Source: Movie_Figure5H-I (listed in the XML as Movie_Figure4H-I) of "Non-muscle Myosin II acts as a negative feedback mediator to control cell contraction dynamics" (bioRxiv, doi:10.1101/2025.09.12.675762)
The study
The authors study the signal network that controls Rho activity and cell contraction pulses in adherent human U2OS cells, perturbing the Myosin-activating kinase ROCK1 over the long term or rapidly with light.

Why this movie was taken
It combines a rapid light-controlled ROCK1 perturbation with an actin readout. A live U2OS cell, treated with nocodazole (30 µM) to stimulate contraction dynamics, expresses mTurquoise2-ROCK1-eDHFR (left, "ROCK1"), mCherry-Actin (right, "Actin") and a plasma membrane HaloTag receptor (not shown). A 405 nm pulse in TIRF mode uncages a chemical dimerizer over the whole cell attachment area, designed to link ROCK1 to the receptor. Both panels are greyscale TIRF images of the same field, showing signal close to the attached cell surface. Frames are 8 s apart; the printed clock runs from 00:00 to 14:32 min:sec. The legend puts uncaging at timepoint 0, but whether this matches the printed 00:00 is unsure. Scale bar 10 µm.

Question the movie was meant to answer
Does the actin signal at the attached cell surface change when ROCK1 is targeted to the plasma membrane, and if so how, when and where?

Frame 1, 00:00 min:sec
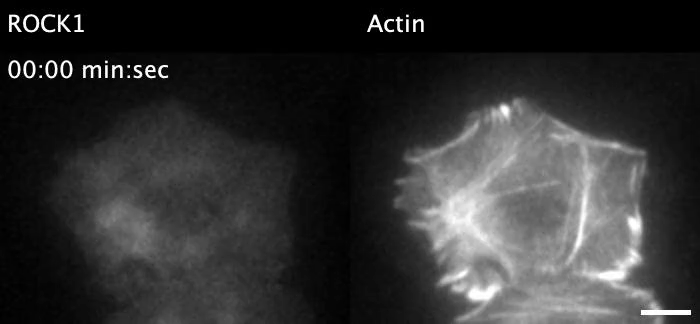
This U2OS cell is pulling on its substrate through an actomyosin cortex and stress fibres, and its ROCK1 seems to be still mostly cytosolic. In such cells, active Rho recruits and activates ROCK, which raises myosin light chain phosphorylation, partly by inhibiting myosin phosphatase; Rho also drives actin assembly through formins. Nocodazole depolymerises microtubules, releasing the Rho activator GEF-H1, and the resulting positive and delayed negative feedback can produce contraction pulses. The dimerizer, once uncaged, should hold ROCK1 at the membrane without waiting for Rho, testing how the actin network responds to the kinase's arrival.

The ROCK1 signal is dim and diffuse, with no sharp membrane pattern, as expected for a soluble pool sampled by TIRF. Its one brighter patch lies near the node where actin bundles converge; it could be local enrichment, or just thicker cytoplasm or closer attachment there. Actin is already organised for tension: concave edge bundles span anchored corners, long fibres cross the cell, and short bright spikes at the margin probably end at adhesions. A neighbouring cell with parallel fibres abuts one side. A single frame cannot show whether pulses are under way, and the low ROCK1 signal suggests, without proving, that recruitment has not yet occurred.

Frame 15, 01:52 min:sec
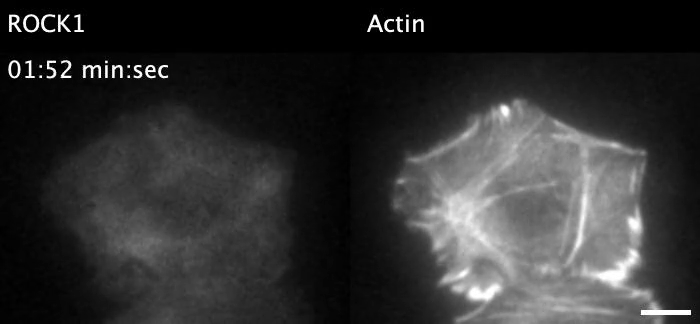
ROCK1 is gathering at the attached surface in local patches that come and go, as expected if endogenous Rho pulses are recruiting it before the dimerizer acts. The patch by the actin node is strongest at about 00:16, loses roughly half of its excess by 00:56, then partly returns a little closer to the lower margin by 01:36. A small patch between the node and the nearby edge arc peaks at about 00:24 to 00:32. Another appears across the cell near the long fibre at about 01:12 and shifts outward toward the opposite edge. This turnover over tens of seconds makes fixed thick cytoplasm an unlikely sole explanation, though no Rho sensor is shown.

Diffuse actin follows these patches. Between the node and the edge arc it peaks at about 00:32 and then falls by about 15%, while toward the lateral edge it gains about 15% by 01:52 as ROCK1 builds there. Rho probably drives actin assembly and ROCK1 recruitment together, although a membrane moving closer to the substrate could brighten both. The edge arcs, long fibres and node keep their architecture. ROCK1 shows no sustained, cell-wide rise, so dimerizer-driven recruitment is still not evident, and this interval probably serves as a baseline.

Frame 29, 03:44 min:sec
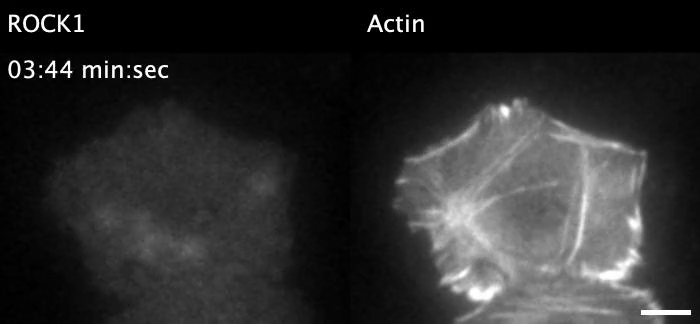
ROCK1 continues to arrive in local pulses, each with its own timing, which suggests that excitable signalling within each region sets recruitment rather than a global trigger. Near the actin node, ROCK1 is concentrated at about 02:08, then spreads and weakens. Across the cell, between the long fibre and the lateral edge, it peaks later, around 02:32 to 02:48, and shrinks to a small, distinct focus by 03:44. A new focus appears beside the node patch from about 03:04, toward the cell middle, so activity may be spreading into neighbouring cortex or starting afresh there.

Diffuse actin between the long fibre and the lateral edge pulses with ROCK1: it climbs by nearly 10% to a peak around 02:40 and has lost that gain by 03:44. This fits Rho driving actin assembly alongside ROCK1 recruitment, but a membrane moving closer to the substrate could brighten both signals. Actin also dims at the node as ROCK1 there weakens, so the cell as a whole loses about 6% after a nearly steady start. The main bundles stay in place. ROCK1 remains patchy and transient, without the sustained cell-wide rise expected from the dimerizer.

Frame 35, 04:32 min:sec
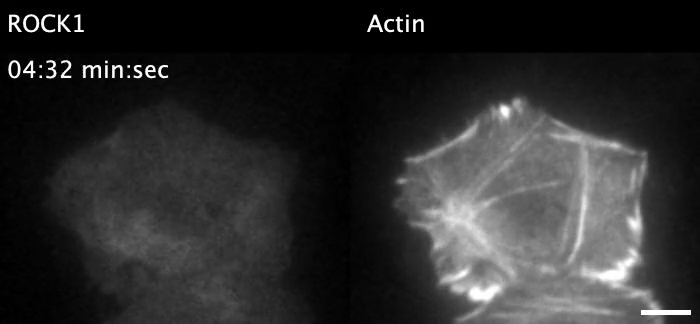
ROCK1 recruitment near the actin node changes from compact foci to a broader, diffuse zone, as would happen if a local Rho pulse spreads through the cortex. Two main foci stand out at 03:52, one dominates at 04:00, and by 04:16 to 04:32 they have merged into a haze. The total ROCK1 there does not fall, so the pulse is spreading rather than ending. The lateral-edge focus fades more unevenly, weakening around 04:00, returning slightly at 04:16 and almost gone by 04:32.

Diffuse actin again goes with the local ROCK1. Near the lateral edge it drops by a further 6% or so as the focus there dies away, whereas under the persisting node zone it holds and gains at most a percent or two from about 04:00, too little to establish new assembly. The main bundles hold their positions, and actin over the whole cell dims by about 3%. ROCK1 shows no sustained, cell-wide gain, so dimerizer-driven recruitment is still not evident.

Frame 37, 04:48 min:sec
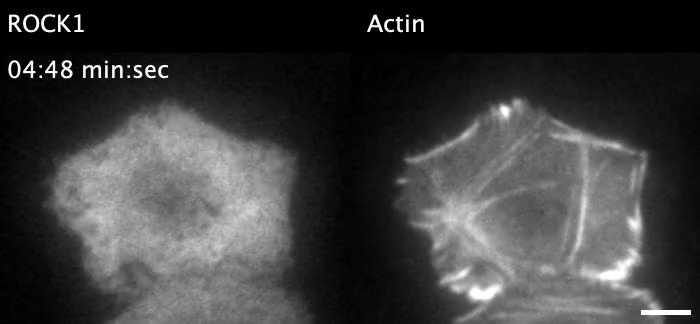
The dimerizer now appears to be capturing ROCK1 from the cytosol onto the plasma membrane across the whole cell, overriding the local, pulse-driven recruitment. ROCK1 rises clearly by 04:40 and further by 04:48, to nearly three times its earlier level, reaching the margins and swamping the diffuse node patch. The neighbouring cell, which already carried ROCK1 signal, brightens too, so it was probably illuminated as well. Uncaging therefore probably occurred between 04:32 and 04:40, making the printed 00:00 the start of the baseline. ROCK1 stays lower beneath the cell centre, where actin is also sparse, perhaps because the membrane there lies farther from the substrate or holds less receptor.

Actin starts to fall as ROCK1 rises: diffuse actin dims across both cells, by about 6% in 16 s, nearly three times the steepest fall over the same time in the baseline. ROCK1 and actin moving in opposite directions argues against a simple change in cell-substrate distance. Edge arcs, long fibres and adhesion-associated spikes persist, so bleaching alone is an unlikely cause. An early loss of cortical actin is the likelier reading, from a drop in Rho-driven assembly or from the first contraction of the cortex; nothing here separates these.

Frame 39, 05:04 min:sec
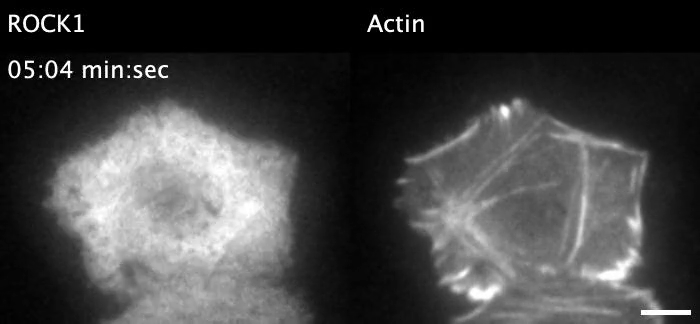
The plasma membrane keeps accumulating ROCK1 as the dimerizer continues to couple cytosolic kinase to the receptor, with no plateau yet. ROCK1 climbs steadily through 05:04 while the cell outline holds, and the gain is largest in a broad, mottled ring around the dimmer cell centre. The outermost rim and the neighbouring cell gain less. Unequal receptor density, uneven uncaging light or membrane-substrate distance could each produce this pattern. Residual Rho binding might add to the mottling, but no discrete pulse stands out above the general rise.

Actin keeps going the other way. The haze between bundles loses another 6%, about 12% since 04:32, with the largest losses around the node and toward the lateral edge, the two places where ROCK1 pulsed before. The fibres running from the node to the far margin stand out more sharply, largely because the haze around them has thinned. The cortex may be losing Rho-driven actin assembly, or myosin activated by the recruited ROCK1 may be drawing loose filaments into bundles. Uniform bleaching fits poorly, since the actin at the anchored corners dims much less. Edge arcs and adhesion-associated spikes hold their places, so large-scale contraction is not visible.

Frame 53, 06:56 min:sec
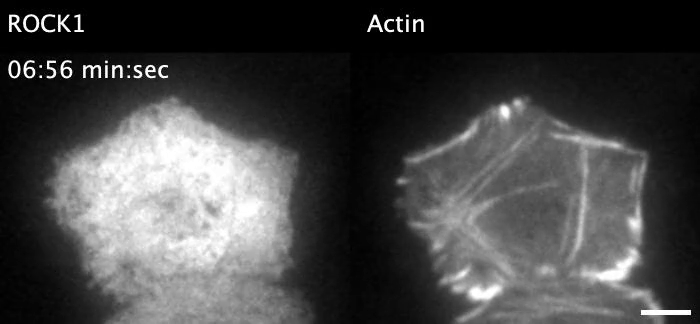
The plasma membrane is approaching its capacity for dimerizer-held ROCK1, probably because free receptor, uncaged dimerizer or cytosolic kinase is running short. ROCK1 climbs until about 05:44 to 06:16, then levels off and looks slightly lower by 06:56, although display saturation could hide further gain. The dim centre largely fills in, so receptor is present there too and its earlier weakness was partly slower loading or a more distant membrane. A compact bright spot remains just lateral to the long fibre, where pulses occurred before, but it has persisted since 05:04 and is not clearly a new pulse.

The actin loss completes as ROCK1 loading does. Diffuse actin reaches its floor at about 05:44, some 15% below its level at 04:32 over the cell as a whole and about a quarter below it near the lateral edge, then stays flat to 06:56. The cortex has thus settled within about 70 s of capture into a new state with less actin at the attached surface. The two fibres running from the node to the far margin are more distinctly separated and the node is less compact, while the edge arcs, long fibre and marginal spikes hold their places, so adhesions probably resist the load. Neither an actin pulse nor cell-wide contraction is visible.

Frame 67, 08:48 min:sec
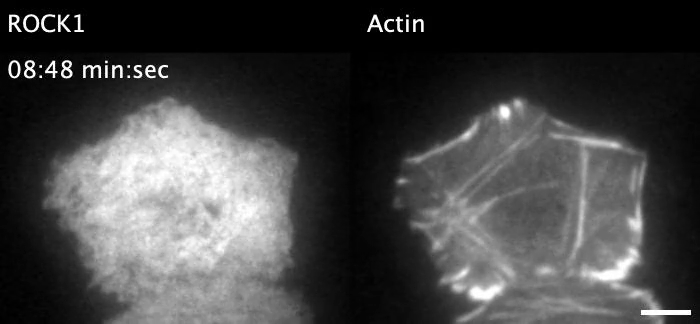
The cell now holds its dimerizer-recruited ROCK1 near a slowly falling plateau. The kinase still covers the attached membrane, but its signal eases down gradually through 08:48, without the cell edge retreating. Bleaching, receptor internalisation or slow release could each cause this. The compact spot lateral to the long fibre softens into its surroundings, and no new local ROCK1 pulse stands out, although the large tethered pool could mask endogenous Rho-driven recruitment.

Diffuse actin stays near its low level over most of the cell, so the early loss was not a brief dip. Remodelling is local: the node opens into a looser, star-like set of short strands, and the haze at its hub and at the margin beside it thins by only 3 to 4%. Sustained myosin activity probably gathers or breaks down the loose meshwork while adhesion-anchored bundles bear tension. The opposite side behaves differently, as actin between the long fibre and the lateral edge begins to creep up from about 08:08, by some 5%, without a rise in ROCK1. The long fibre, its faint companion and the edge arcs persist. Slow drift unrelated to ROCK1 could contribute to such small changes.

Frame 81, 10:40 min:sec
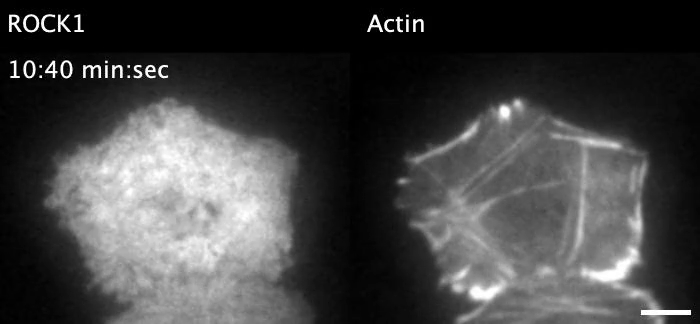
The cell is in a near-steady state for ROCK1, which stays held across the attached membrane, while cortical actin begins to rebuild in one region. ROCK1 declines only slightly through 10:40, and its shifting mottle produces no discrete pulse. Small gaps beneath the cell centre keep their positions for almost two minutes and become a little more distinct, so they are probably stable places where the membrane sits farther from the substrate or lacks receptor.

Diffuse actin between the long fibre and the lateral edge becomes about 15% denser over this interval, most steeply from about 09:20 to 09:52, without a matching rise in ROCK1. This could be renewed cortical assembly, perhaps from recovering Rho activity, and the independence from ROCK1 makes membrane settling a weaker explanation. The node does not share in it: its strands persist, and two of them join into a small loop beside the margin. Edge arcs, the long fibre and its companion, and adhesion-associated spikes persist. Sustained ROCK1 still triggers no cell-wide actin pulse or retraction.

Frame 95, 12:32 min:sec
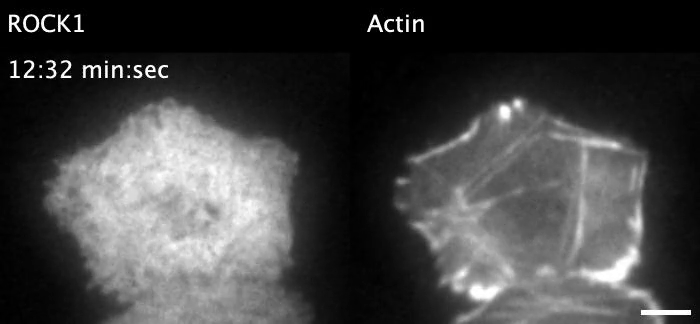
The cell remains in its anchored state, with ROCK1 held across the attached membrane while cortical actin recovers in a second region. ROCK1 is nearly level through 12:32, and its fine mottle shifts without forming a discrete pulse. The gaps beneath the cell centre stay in place, supporting a stable local difference in membrane height or receptor density.

Diffuse actin on the cell-centre side of the node becomes more than 10% denser from about 10:48, while ROCK1 there drifts slightly down, so the kinase no longer marks where actin gathers. Near the lateral edge actin rises to a small peak at about 11:00, dips, and stays denser than before. Both fit endogenous, probably Rho-driven, cortical assembly resuming beneath the tethered kinase. The node's curved fibre fades toward its far end and looks straighter by 12:32, and the hub's brightest part shifts slightly toward the paired fibres, so the bundle is probably being pulled taut or partly dismantled. The paired fibres blur around 11:36 to 12:16 but are distinct again at 12:32, so that was probably focus rather than disassembly. Actin at two anchored corners increases, and the edge arcs and outline hold without retraction.

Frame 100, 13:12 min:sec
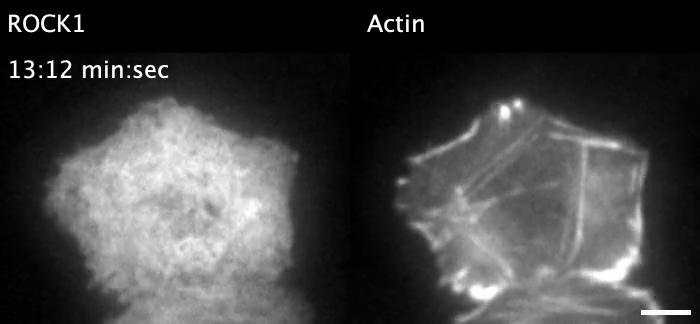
The cell stays in its tensed, anchored state about eight and a half minutes after ROCK1 capture, showing that the attached actin network tolerates prolonged kinase recruitment without collapsing. ROCK1 remains spread across the membrane, and the gaps beneath the cell centre keep their positions. A small patch just lateral to the long fibre, where endogenous pulses occurred before uncaging, becomes a little more distinct from about 12:48 and remains at 13:12. This could be weak Rho-driven enrichment on top of the tethered pool, but it is close to the size of the background mottle.

Diffuse actin beside this patch is at most slightly denser, too little to establish a coupled actin response. The node strands, paired fibres and long fibre persist; their blur at 13:04, along with the broader ROCK1 bright areas, reverses by 13:12 and reflects focus. Edge arcs and marginal spikes hold, so adhesions probably still balance the myosin load.

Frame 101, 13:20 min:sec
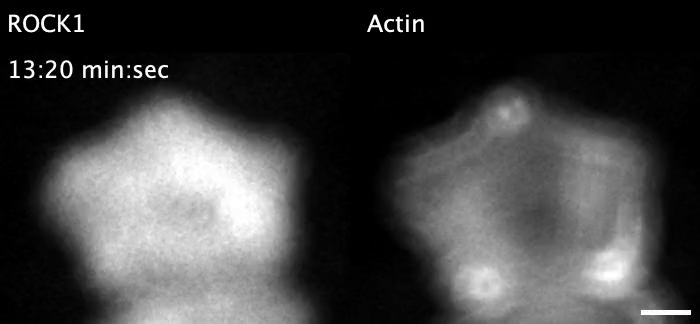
The cell probably remains in its tensed, anchored state, because the abrupt change here is loss of focus rather than actin disassembly. Within 8 s the node strands, paired fibres, long fibre and edge arcs all dissolve into haze, the brightest actin accumulations at three corners become ring-like discs, and ROCK1 loses its fine mottle. The neighbouring cell blurs too. Real dismantling of the bundles would be unlikely to happen everywhere at once or to soften ROCK1 equally, and tension release should let the margins recoil. Instead, the cell's overall shape and its anchored corners stay in place, so no retraction is evident.

ROCK1 looks brightest in a broad arc around the lateral side of the cell centre, including the site of the small patch that sharpened before. Local enrichment may contribute, but blurred light from thicker cytoplasm could look the same, so this frame cannot establish a new ROCK1 pulse or an actin response.

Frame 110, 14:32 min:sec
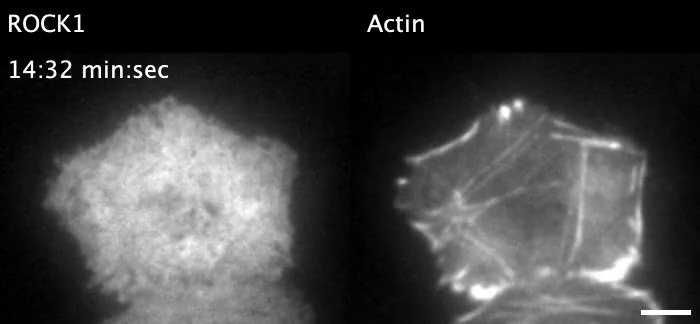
The cell is still in its anchored state: focus is back by 13:28, and the node strands, paired fibres, long fibre, edge arcs and anchored corners are all where they were, confirming that the bundles never disassembled. The broad ROCK1 arc at 13:20 disappears with refocusing, so it was mostly blurred light rather than a recruitment pulse.

Cortical actin still rises and falls locally while tethered ROCK1 stays even. On the cell-centre side of the node, diffuse actin is densest at about 13:36 and has lost some 10% by 14:32, with no matching change in ROCK1. Near the lateral edge it becomes slightly denser from about 14:08. The compact ROCK1 patch just lateral to the long fibre persists and is slightly clearer at 14:24 to 14:32; a weak endogenous Rho pulse could add to both there, but so could membrane settling closer to the substrate.

About ten minutes after capture, ROCK1 still covers the attached membrane without actin collapse or retraction. Diffuse actin has recovered part of its rapid early loss, ending about 6% below its level just before capture, and its recovery is regional. Causation by ROCK1 is unproven.

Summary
This U2OS cell pulls on its substrate through anchored edge arcs, long fibres and a node of converging bundles. In such cells, Rho recruits ROCK1, which activates myosin, and feedback can generate contraction pulses. From 00:00 to 04:32, ROCK1 gathers in brief local patches, mainly at the node and between the long fibre and the lateral edge, and diffuse actin rises and falls with them, probably because Rho pulses drive both. By 04:40 ROCK1 rises across the whole attached membrane, so uncaging probably occurred just before this. Loading levels off around 05:44 to 06:16, then ROCK1 declines slowly but stays high to 14:32.

As ROCK1 loads, the diffuse actin between bundles falls quickly and broadly, reaching a floor at about 05:44. It then stays low and partly recovers, first near the lateral edge from about 08:08 and later on the cell-centre side of the node from about 10:48. The node loosens into separate strands and some marginal spikes weaken, while most edge arcs and the long fibre persist, actin at two anchored corners increases, and the outline does not retract. The blur at 13:20 was focus loss.

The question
Yes, actin changes, though one cell cannot prove the cause. Within about 70 s of ROCK1 capture, actin at the attached surface drops by about 15% over the cell, most near the lateral edge (about a quarter) and at the node (about a fifth). It later regains about 10%, unevenly, and ends about 6% below its level just before capture. No cell-wide actin pulse or collapse is visible.

Actin had already lost about 10% before capture, but far more slowly. Uniform bleaching fits poorly, because the anchored corners dim little and the haze later recovers. A membrane moving away from the substrate is not favoured, since ROCK1 rises, but is not excluded. Many cells, a membrane marker and 405 nm light without dimerizer are needed.

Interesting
1. Before capture, local ROCK1 and diffuse actin fluctuate together (mean correlation about 0.6, actin trailing by about one frame, 8 s); afterwards this coupling is lost, although actin still rises and falls locally. In another movie of this study with a Rho sensor, ROCK1 likewise tracks Rho before capture (about 0.6) and not after. Tethering probably frees ROCK1 position from Rho, or masks Rho-driven recruitment. Confidence is high for the loss of coupling and low for any suppression of Rho pulses. Imaging Rho and actin together with graded uncaging would help.

2. Actin falls as fast as ROCK1 loads. In the Rho-sensor movie the sensor drops by about 12% within half a minute of capture and recovers over roughly three minutes, whereas in a myosin movie cortical myosin builds up over many minutes. Known myosin feedback on GEF-H1 also acts over minutes (PMC7710677). The early loss may therefore reflect reduced Rho-driven assembly, perhaps because tethered ROCK1 binds or inhibits Rho, rather than slow myosin accumulation. Rapid activation of myosin already present remains possible, and ROCK1 could compete with the sensor for Rho. Confidence is moderate for the fall and low for the mechanism. Kinase-dead and Rho-binding-deficient ROCK1 would test it.

3. Recovery is regional although ROCK1 is held everywhere: the lateral compartment recovers first, the inner side of the node later, and the latter falls again after 13:36. Rho activity may be restarting locally, or regions may differ in Rho activators, adhesion or tension. Confidence is moderate for the difference. Combining Rho and myosin imaging with traction microscopy would help.

